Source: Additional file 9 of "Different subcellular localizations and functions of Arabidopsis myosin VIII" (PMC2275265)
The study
The authors express fluorescent fusions of truncated myosin VIII proteins in plant cells and compare where they lie with markers of other cell structures, including endosomes. The ATM1 construct (a myosin VIII) keeps the IQ and tail domains but lacks the motor head that binds actin.

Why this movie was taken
To film the endosomal marker ARA6 together with truncated ATM1 in the same living cell. It shows an abaxial leaf epidermal cell of Nicotiana benthamiana transiently expressing both fusions after Agrobacterium infiltration. Left panel, labelled ATM1: RFP-ATM1(IQ-tail), shown in magenta. Middle panel, labelled ARA6: ARA6-GFP, a Rab5 orthologue marking endosomes, shown in green. Right panel, unlabelled: apparently the overlay of the two. Confocal microscopy, with the two colours acquired one after the other. Images were taken every 1.3 s and play at 8 frames per second; the file may repeat images, so its frame count does not give the real duration. No clock is printed. Scale bar 5 µm.

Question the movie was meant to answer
How do ARA6-labelled organelles behave over time in a cell that also expresses truncated ATM1, and how does this relate to the ATM1 signal?

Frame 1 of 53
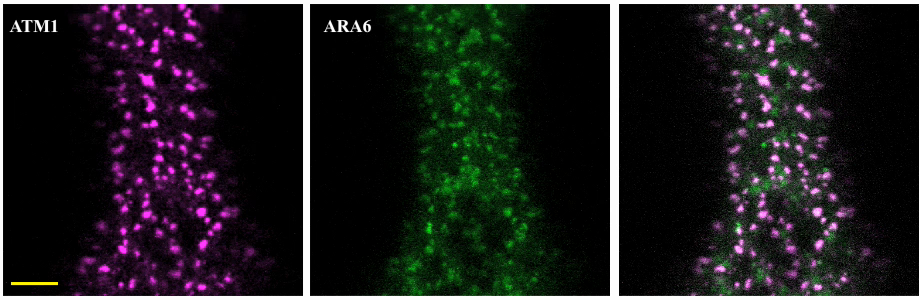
The strip of cortical cytoplasm in this leaf epidermal cell is crowded with small bodies carrying two membrane-associated proteins. ARA6, a plant-specific Rab5 GTPase anchored to membranes by lipid, marks endosomes, which sort material taken in from the plasma membrane and, as multivesicular bodies, pass some of it to the vacuole. In leaf epidermis generally, such organelles move along actin, driven largely by class XI myosins. Myosin VIII is instead linked in other work to the plasma membrane, plasmodesmata and endocytosis (PMC8750215). The truncated ATM1 keeps its light-chain-binding IQ motifs and tail but cannot walk on actin, so its location reports what the IQ-tail region binds; overexpressed, it could also interfere with native myosin.

At the start, ATM1 is concentrated in many discrete bodies rather than spread evenly along the membrane. ARA6 is also punctate, over a hazier background that probably combines cytosolic, membrane and out-of-focus protein. About half of the ARA6 peaks lie within 0.35 µm of an ATM1 peak, against about a fifth expected by chance, while others have little ATM1 or sit just beside an ATM1 body. The ARA6 signal on ATM1 bodies rises almost in proportion to ATM1 brightness, so it could be proportional recruitment or RFP light leaking into the GFP channel. Because the colours were taken in sequence, a moving organelle could appear displaced. One frame cannot show motion.

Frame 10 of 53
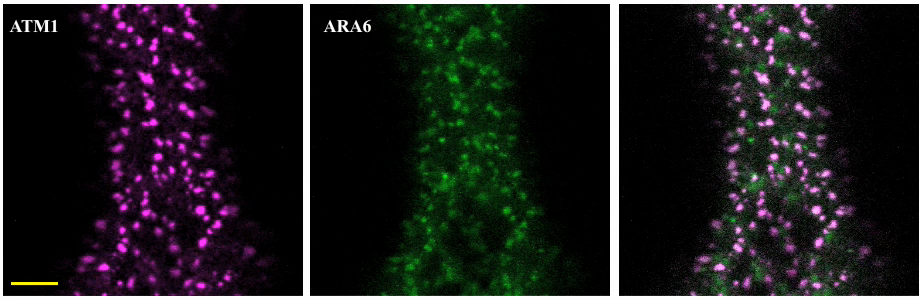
The two labelled populations differ in behaviour: most ATM1 bodies stay almost fixed in the cortex, while some ARA6 bodies with little ATM1 move among them. In the lower cell, ARA6 signal that partly overlapped an ATM1 body draws away by roughly 0.7 µm relative to it and resolves into two spots, while the ATM1 body stays put, so they were probably separate organelles in contact or passing. Higher up, an ARA6-rich body holds its place for most of the interval, then appears about 1.5 µm to one side within one 1.3 s step. If it is the same endosome, it moved at just over 1 µm/s. Other ARA6 spots appear or fade, perhaps by moving through the focal plane.

Because images are repeated, this spans only about 4 s. The truncated ATM1 bodies may be tethered to the cortex or cut off from motor-driven transport, whereas the mobile ARA6 endosomes can probably still engage actin and native myosins. Neither cause is established here. Truncated ATM1 clusters also show very little lateral movement in other work, where they lie on the plasma membrane (PMC8750215), which favours a membrane tether.

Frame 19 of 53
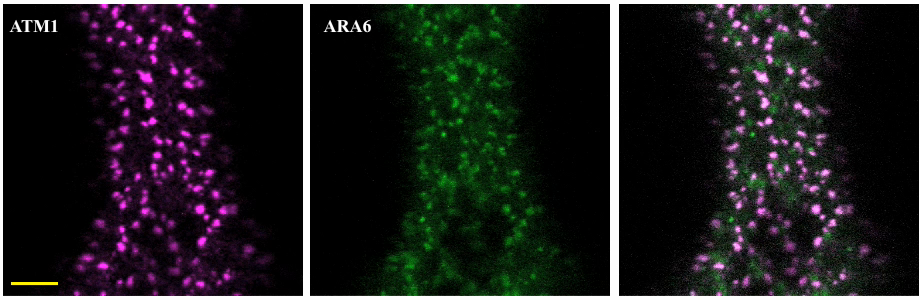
The ARA6 endosomes with little ATM1 are mostly making short, reversible movements, while the ATM1 bodies hold their pattern. Over roughly 4 s, two ARA6-rich endosomes on the left of the cell wander by about half a micron between images, with partial returns; the lower one began as two close spots, so some of its apparent wandering may be one spot fading as the other brightens. Another, lying between two ATM1 bodies, stays near one and then shifts about half a micron to the edge of the other, where their signals touch. This could be a brief encounter, docking or chance overlap; fusion cannot be concluded.

Such wandering suggests loose tethering or diffusion in crowded cytoplasm, perhaps with brief actin-linked pulls. No sustained run is visible, so nothing in this interval requires motor transport.

In the lower cell, a row of ARA6 spots matches a stationary row of ATM1 bodies in the separate channels and persists. Signal on the bodies themselves still scales with ATM1 brightness and may be partly leakage, but an ARA6 patch lying beside two of them does not, so at least that ARA6 membrane stays close to the row. This supports a second, stationary ARA6 population, though without shared movement contact and a common organelle cannot be told apart.

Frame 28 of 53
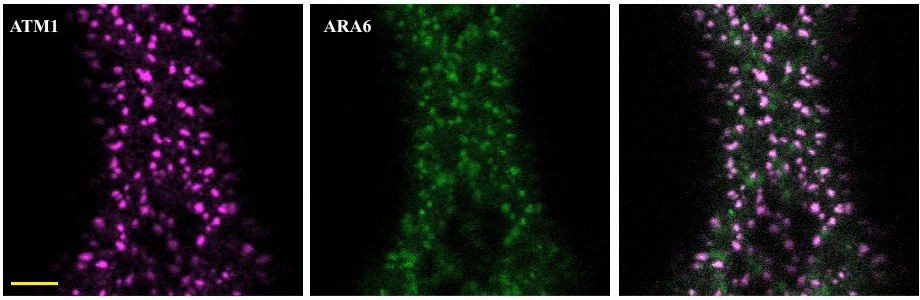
The ATM1 bodies stay anchored while single ARA6 endosomes visit and leave them, which argues that some contacts are brief. On the right flank, an ARA6 endosome touching an ATM1 body at the start lies over it 1.3 s later, with no separate ARA6 peak left. In the next image the extra ARA6 signal is gone from the body and an ARA6 spot stands about 1.3 µm away, probably the same endosome moving on. The ATM1 body neither followed it nor changed visibly. On the left, a bright ARA6 endosome leaves its place; a bright spot appears about 2 µm away at the edge of another ATM1 body, then is gone too. If these are one endosome, it made a fast step of about 1.6 µm/s, compatible with an actin-linked pull, though the path was not captured and a change of focal depth remains possible.

In the lower left, another ARA6-rich endosome shifts in small, uneven steps, ending about 0.7 µm from its start while nearby ATM1 bodies barely move. That could be constrained diffusion or a weak actin-linked pull.

Not all ARA6 with little ATM1 is mobile: several hazier patches also stay put beside or between ATM1 bodies. Immobility therefore need not result from carrying truncated ATM1; crowding or tethering to shared cortical structures could hold both.

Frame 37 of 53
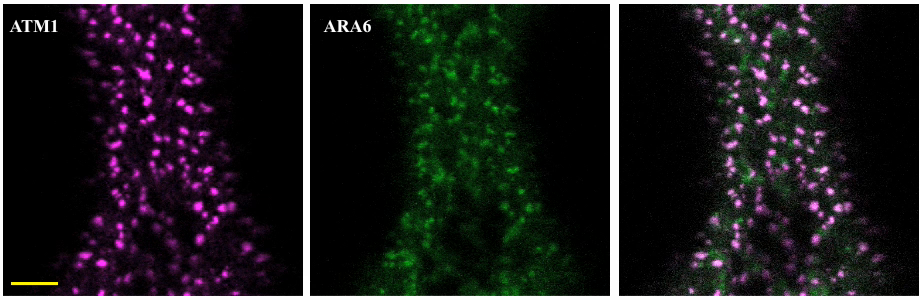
Individual ARA6 endosomes still change position while the ATM1 bodies around them stay anchored. On the upper left, an ARA6 endosome starts about 1 µm from an ATM1 body, closes the gap in small steps over roughly 4 s and ends pressed against it. The slow, one-way approach could be a weak pull or biased diffusion, and the stop could mean docking or simple crowding.

In the lower left, one ARA6-rich endosome is next seen, dimmer, almost 2 µm away beside another ATM1 body. It pauses there, then sits about 0.7 µm back toward its starting side. If this is one endosome, the quick step followed by a pause and partial return suggests brief engagement with actin and native myosin between tethered or confined periods. The path was not captured, so one endosome leaving focus as another entered remains possible. The ATM1 bodies it approached did not move with it.

In the upper cell, ARA6 signal with little ATM1 gathers into a thin streak about 2 µm long that holds its shape between images, so it is not motion blur. It could be an elongated endosome, a row of endosomes or the edge of a cytoplasmic strand. Hazier ARA6 patches at mid-cell and in the lower right persist beside the same ATM1 bodies, possibly on a shared cortical tether, but contact and common membrane cannot be separated here.

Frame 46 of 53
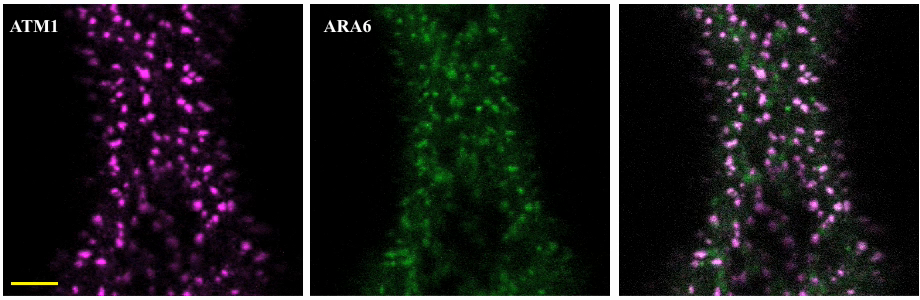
The ARA6 endosomes keep exchanging positions around an almost unchanged ATM1 array, so the two markers remain dynamically distinct. In the lower left, the ARA6 endosome beside an ATM1 body is next seen about a micron away, on the other flank of the same body. Two ARA6 spots then lie about 1.3 and 1.9 µm farther on, and both are gone or very dim by the end. If one of these is the same endosome, it skirted the ATM1 body and then left it at 1-1.5 µm/s, compatible with an actin-linked pull. Two similar spots make its identity uncertain, and the ATM1 body was left behind.

On the upper left, the ARA6 endosome pressed against an ATM1 body stays there for another 1.3 s, is next on the opposite side, and then lies about 1 µm beyond it. The contact lasted several seconds yet ended without moving the body, which favours temporary docking or obstruction over fusion, again if one endosome was followed.

Elsewhere, bright ARA6 spots appear beside or between ATM1 bodies for a single sampled moment, probably by crossing the focal plane. Yet the hazy ARA6 patch around a mid-cell ATM1 body, the patch in the lower-right ATM1 row and the thin upper streak persist. Brief encounters and stable associations thus coexist; persistence alone cannot show that ATM1 recruits or immobilises endosomes.

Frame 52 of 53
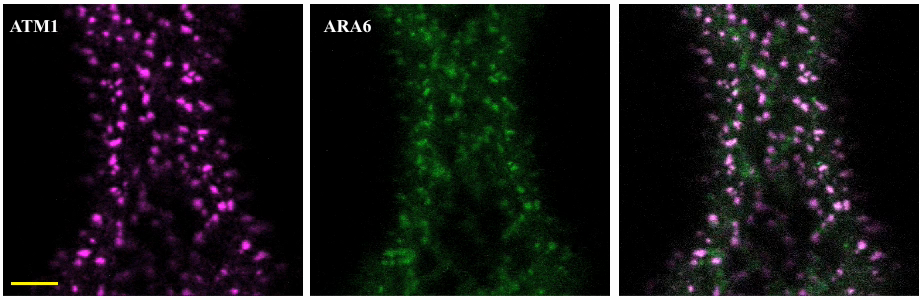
The ATM1 array remains anchored to the end: over roughly 2-3 s its bodies keep their spacing and none travels. Those near the middle of the lower cell fall to about two thirds of their brightness, including inner members of the right-hand row, while bodies on the outer right flank mostly gain about a third or more. The same central dimming has been under way since the start, and both markers have slid together by about 0.9 µm across the whole field. A steady shift of the tissue through the focal plane, across a curved cell, explains this better than release of truncated ATM1, and it strengthens the case that some earlier ARA6 disappearances were also changes in depth.

ARA6 endosomes still rearrange more than the ATM1 bodies. Two bright spots in the upper cell appear between ATM1 bodies, and by the end only one ARA6 spot remains nearby, over an ATM1 body; the lower-left ARA6 row and the outer part of the lower-right row persist beside their ATM1 partners.

Over about 22 s, then, mobile ARA6 endosomes pass a nearly stationary ATM1 population, and other ARA6 signal stays with it. A shared membrane or cortical tether could explain the lasting pairs, and leakage between channels could add to their overlap; joint movement, beyond the slide of the whole field, was never seen, so none is proven.

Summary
ARA6, a Rab5-family GTPase, marks endosomes that sort internalised material. Truncated ATM1 cannot bind actin through a motor head, so its position reports what its IQ-tail region binds. In this epidermal cell, it gathers in discrete cortical bodies that keep their spacing for the whole movie, about 22 s (18 distinct images at the stated interval). The whole field slides by about 0.9 µm; once that is removed, most ATM1 bodies end within about 0.25 µm of their start.

Throughout, some ARA6 endosomes with little ATM1 shift, wander and partly return. Shifts are mostly 0.5-1 µm; a few apparent steps reach 1.5-2 µm within 1.3 s (at about 3, 8 and 12 s), but their paths were not captured. No sustained run was seen. Other ARA6 spots, hazy patches and an upper streak persist beside or over ATM1 bodies or between them.

Central ATM1 bodies in the lower cell dim steadily from the start while some outer ones brighten, which suggests a slow focal shift, so some disappearances are probably changes in depth. Confined diffusion, tethering and brief actin-linked pulls could all explain the endosome movements.

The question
The movie answers partly. It shows that the two markers behave differently: ARA6 endosomes with little ATM1 rearrange over seconds, while the ATM1 array keeps its spacing (compare frames 1, 19, 28, 46 and 52). ATM1 bodies did not travel with a moving endosome, and several contacts were brief (frames 19-49): one endosome lay over a body and was apparently gone 1.3 s later, another stayed against one for about 4 s before an ARA6 spot appeared on its far side. About half of the ARA6 peaks coincide with ATM1 bodies, well above chance, and these are the more stable ones: about 85% are found again in place in the next image, against about half of the others.

Whether these pairs share a membrane or only lie close is unresolved, because neither partner moves on its own and the overlay's pale tint is a poor test. ARA6-channel signal on ATM1 bodies also scales closely with ATM1 brightness, so RFP leaking into that channel could account for part of the overlap. In the study's separate film of ARA6 alone, the endosomes rearrange faster, but one other cell at another depth cannot show that truncated ATM1 slows them.

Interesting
1. ATM1 bodies are fixed without a motor head. The IQ-tail probably binds a plasma-membrane structure: in other work its clusters lie on the membrane, move little and partly match remorin 6.6 (PMC8750215). They are also mostly stationary in the study's film of truncated ATM1 alone. The anchor in this cell is a guess. Test: plasmolysis, a plasma-membrane marker, FRAP, and tail deletions.

2. ARA6 seems to form a mobile pool with little ATM1 and a stationary pool on or beside ATM1. These could be different endosomal stages, one population that docks intermittently, or in part leakage between channels. Confidence in the mobile pool is good, in the stationary one moderate. Test: single-label controls for leakage, then faster simultaneous two-colour volume imaging with early- and late-endosome markers.

3. Endosome excursions are short, often with partial return. This could mean confinement, or truncated ATM1 interfering with native myosins. Confidence in short moves is moderate and in interference low. Test: compare tracks in many cells expressing ARA6 alone and across ATM1 expression levels, then add latrunculin B to reveal the actin-dependent part.

